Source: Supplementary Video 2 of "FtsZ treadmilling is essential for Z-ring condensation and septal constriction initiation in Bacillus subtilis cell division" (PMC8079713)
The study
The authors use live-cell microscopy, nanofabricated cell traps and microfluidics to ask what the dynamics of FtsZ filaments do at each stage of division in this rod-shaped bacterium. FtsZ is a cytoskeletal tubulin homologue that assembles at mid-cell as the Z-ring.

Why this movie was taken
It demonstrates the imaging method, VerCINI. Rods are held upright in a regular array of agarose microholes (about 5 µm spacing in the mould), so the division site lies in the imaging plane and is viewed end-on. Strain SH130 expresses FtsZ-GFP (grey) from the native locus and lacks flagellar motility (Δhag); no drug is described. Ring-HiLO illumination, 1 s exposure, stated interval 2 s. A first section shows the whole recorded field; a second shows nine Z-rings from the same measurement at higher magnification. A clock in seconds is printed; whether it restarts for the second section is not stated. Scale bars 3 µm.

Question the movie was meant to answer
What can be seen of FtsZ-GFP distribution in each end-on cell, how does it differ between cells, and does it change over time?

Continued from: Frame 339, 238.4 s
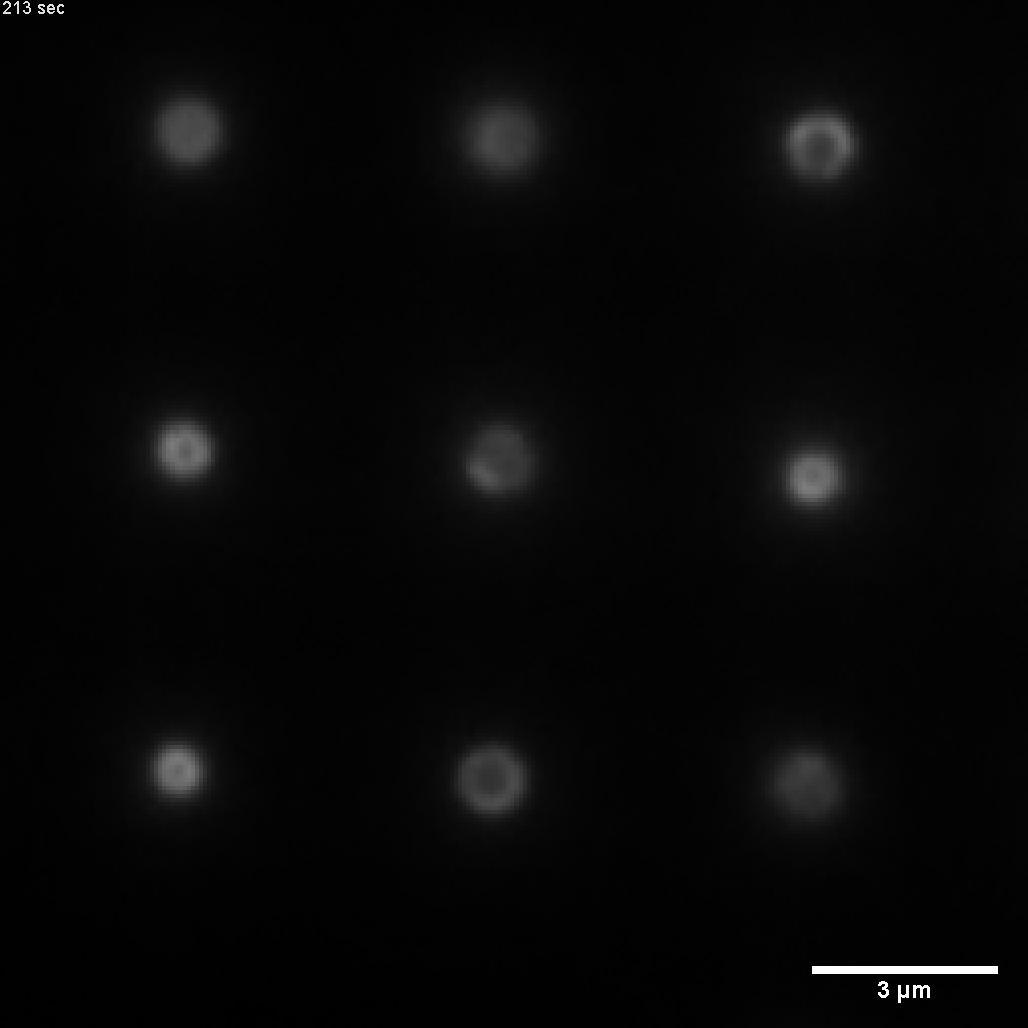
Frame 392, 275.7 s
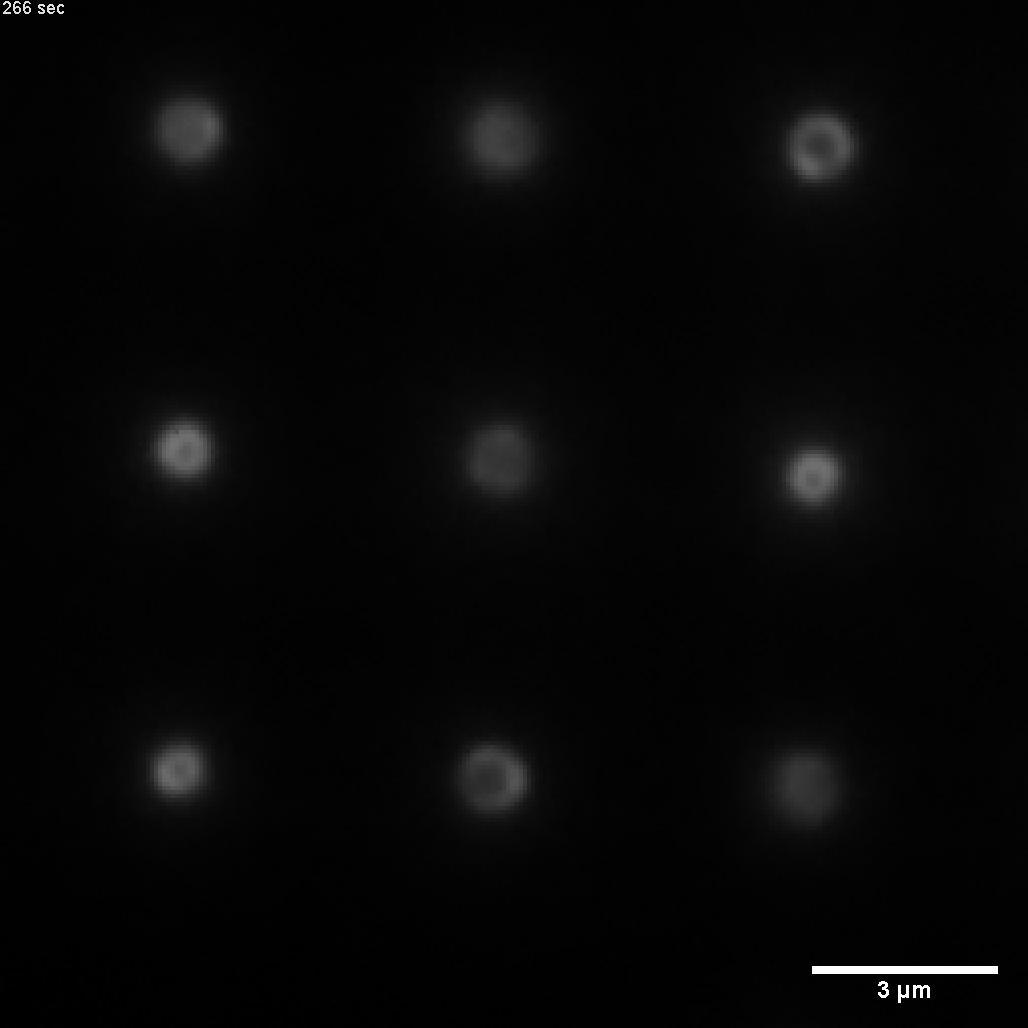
FtsZ in the sparse Z-ring between the constricting septa settles at two nearly fixed sites while its contrast fades. The low flank arc sits slightly higher along the same flank at 222 s and then hardly moves, and by 231 s a second focus stands at the top of the envelope. Both sites keep returning within a narrow stretch of membrane, weaken together, and by 266 s only a dim rim remains. This fits largely immobile filament clusters losing subunits faster than they regain them, although bleaching and slight defocus contribute. In other work, slow or trapped filaments are commoner in nascent rings than in mature ones (PMC11473364).

The full-width rings keep their diameter but not their even coverage. In one, the heavier arc lies on the upper shoulder at 213 s, shifts clockwise along the neighbouring side from about 229 s, is low on the ring at 239 s and reaches the lower opposite flank by about 250 s, roughly 40 nm per exposure. It evens out near 257 s, and a compact patch then stands at that flank at 266 s, so treadmilling explains the shift up to 250 s, while the later patch may be new. The other ring becomes patchy from 239 s and ends heavily one-sided.

The septa do not measurably narrow, and one diffuse cell gains an edge arc over the last few seconds.

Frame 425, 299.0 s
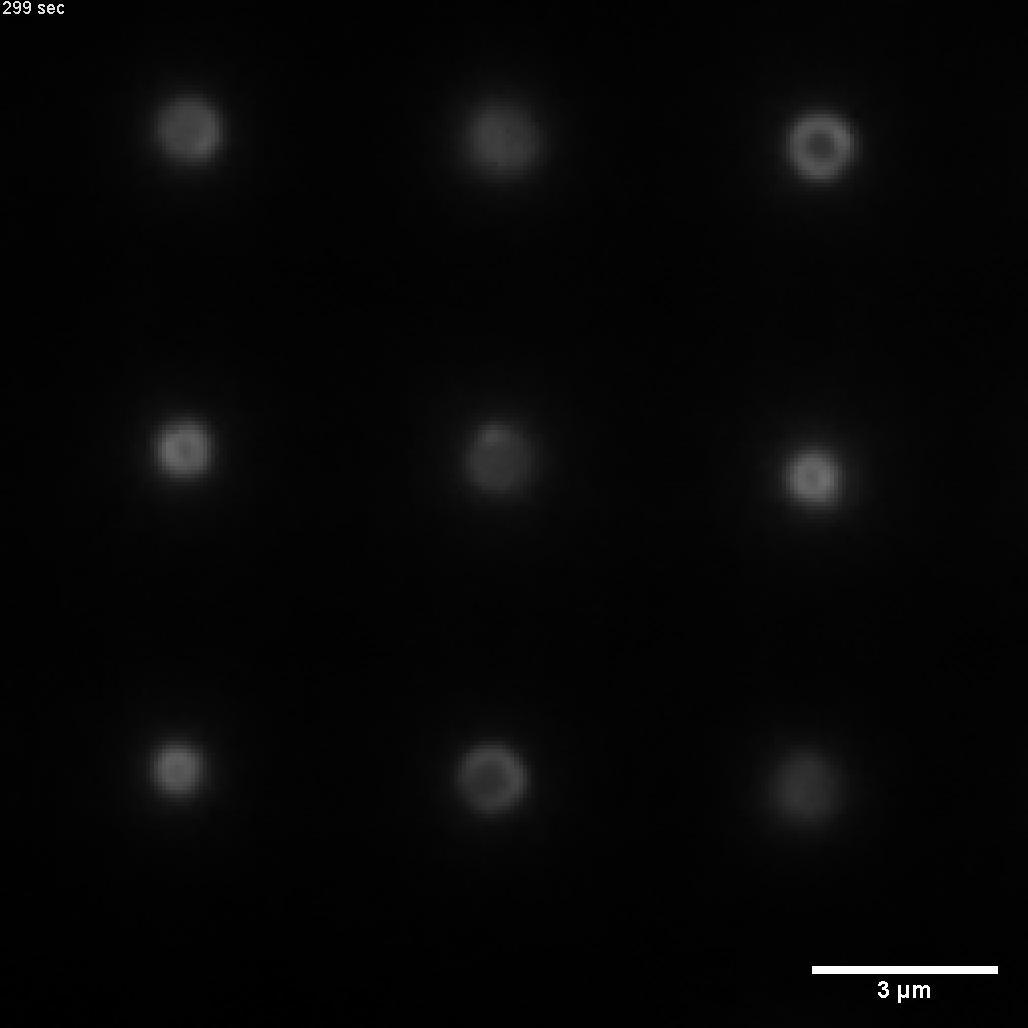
The sparse Z-ring between the constricting septa still assembles FtsZ at its envelope, so its fade to a dim rim was a lull rather than final loss, although the whole cell now looks close to a disc. The low flank brightens near 274 s and dims. A focus at the top then builds from about 284 s, and the flank brightens again beside it, peaking near 293 s. By 299 s the flank is faint while the top focus is at its strongest. The two sites overlap for several seconds, so this is not one filament jumping between them; separate clusters gaining and losing subunits at recurrent sites are likelier.

The heavily one-sided full-width ring loses its flank bias by about 283 s, is briefly heavier over the top at 288 s, and ends dimmer and nearly even. The other full-width ring also evens out, so lopsidedness in established rings is temporary. The diffuse cell's edge arc does not last.

The septa do not measurably narrow. Over these 299 exposures ring size stays fixed while FtsZ coverage keeps changing. The sparse ring has lost its dark centre, whereas one full-width ring keeps its rim contrast, so bleaching alone does not explain the loss; filaments returning to the cytoplasm, or the ring leaving focus, could.

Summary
FtsZ cycles between the cytoplasm and membrane-tethered filaments, which gather into a Z-ring that recruits the septal wall-synthesis machinery; in B. subtilis those enzymes then move independently of FtsZ treadmilling (PMC10994842). Seen end-on, unsynchronised cells show diffuse discs, sparse partial rings, full-width rings (about 1.1 µm to their outer edge) and small bright rings (0.8 to 0.9 µm), probably constricting septa. The movie is one recording shown in parts: the whole field (clock 0 to 99 s), an enlarging view that skips about four exposures per frame up to exposure 200, then nine cells replayed from the first exposure (clock 1 to 299 s). The clock adds one per frame although the stated interval is 2 s, so real times are probably twice those printed. The sparse ring between two septa was broken at 53 s, nearly even at 107 s, a dim crescent at 160 s, two-patched at 187 s, a faint rim at 266 s and a disc with one top focus at 299 s. Full-width rings became lopsided, then evened out, and in two of them an arc moved clockwise around part of the envelope. No ring or septum measurably narrowed, as expected if constriction takes many minutes. General dimming is probably mostly bleaching.

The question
The movie answers the distribution and cell-to-cell parts clearly. At the start, FtsZ-GFP is diffuse in some cells, an even or patchy annulus in others, and a small bright ring or spot in others. It also shows that distribution changes over time: the sparse ring differs between 53, 107, 160, 187 and 299 s while neighbouring septa keep their size. The cause is answered partly. A few patches can be followed over part of a circumference at about 40 to 60 nm per exposure, which is 20 to 30 nm/s at the stated interval and fits treadmilling; other patches brighten and fade in place, which fits local turnover. No patch was followed right around a cell, diffuse cells may hold rings out of focus, and no cell is seen moving to a later division stage.

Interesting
1. The sparse ring loses its dark centre and ends as a weak disc with one focus, while one full-width neighbour keeps its rim contrast despite the same bleaching. It may be losing filaments to the cytoplasm faster than it assembles them. Moderate confidence in the change, low in the cause, as tilt and focus could interfere. A membrane marker, focal stacks and bleaching correction would test this.

2. FtsZ patches travel in some cells and stay put in others. An arc slides clockwise in one full-width ring (about 7 to 20 s) and in another (about 197 to 211 s), whereas the sparse ring mostly holds clusters at two sites from about 216 to 260 s, after one brief slide (196 to 206 s). Mature rings may contain more mobile filaments than nascent ones, as reported elsewhere (PMC11473364). Low to moderate confidence: there are few tracks, and random fluctuations can mimic some of them. Faster imaging, background-subtracted kymographs of many cells and a treadmilling inhibitor would test it.

3. Dense structures also fluctuate: one septum is heavier on one side from about 137 to 153 s, and full-width rings become temporarily lopsided. Uneven FtsZ might briefly bias wall synthesis, averaging out over minutes. Moderate confidence in the fluctuation, low in the consequence. Imaging FtsZ with a septal synthase or pulsed wall label would test it.

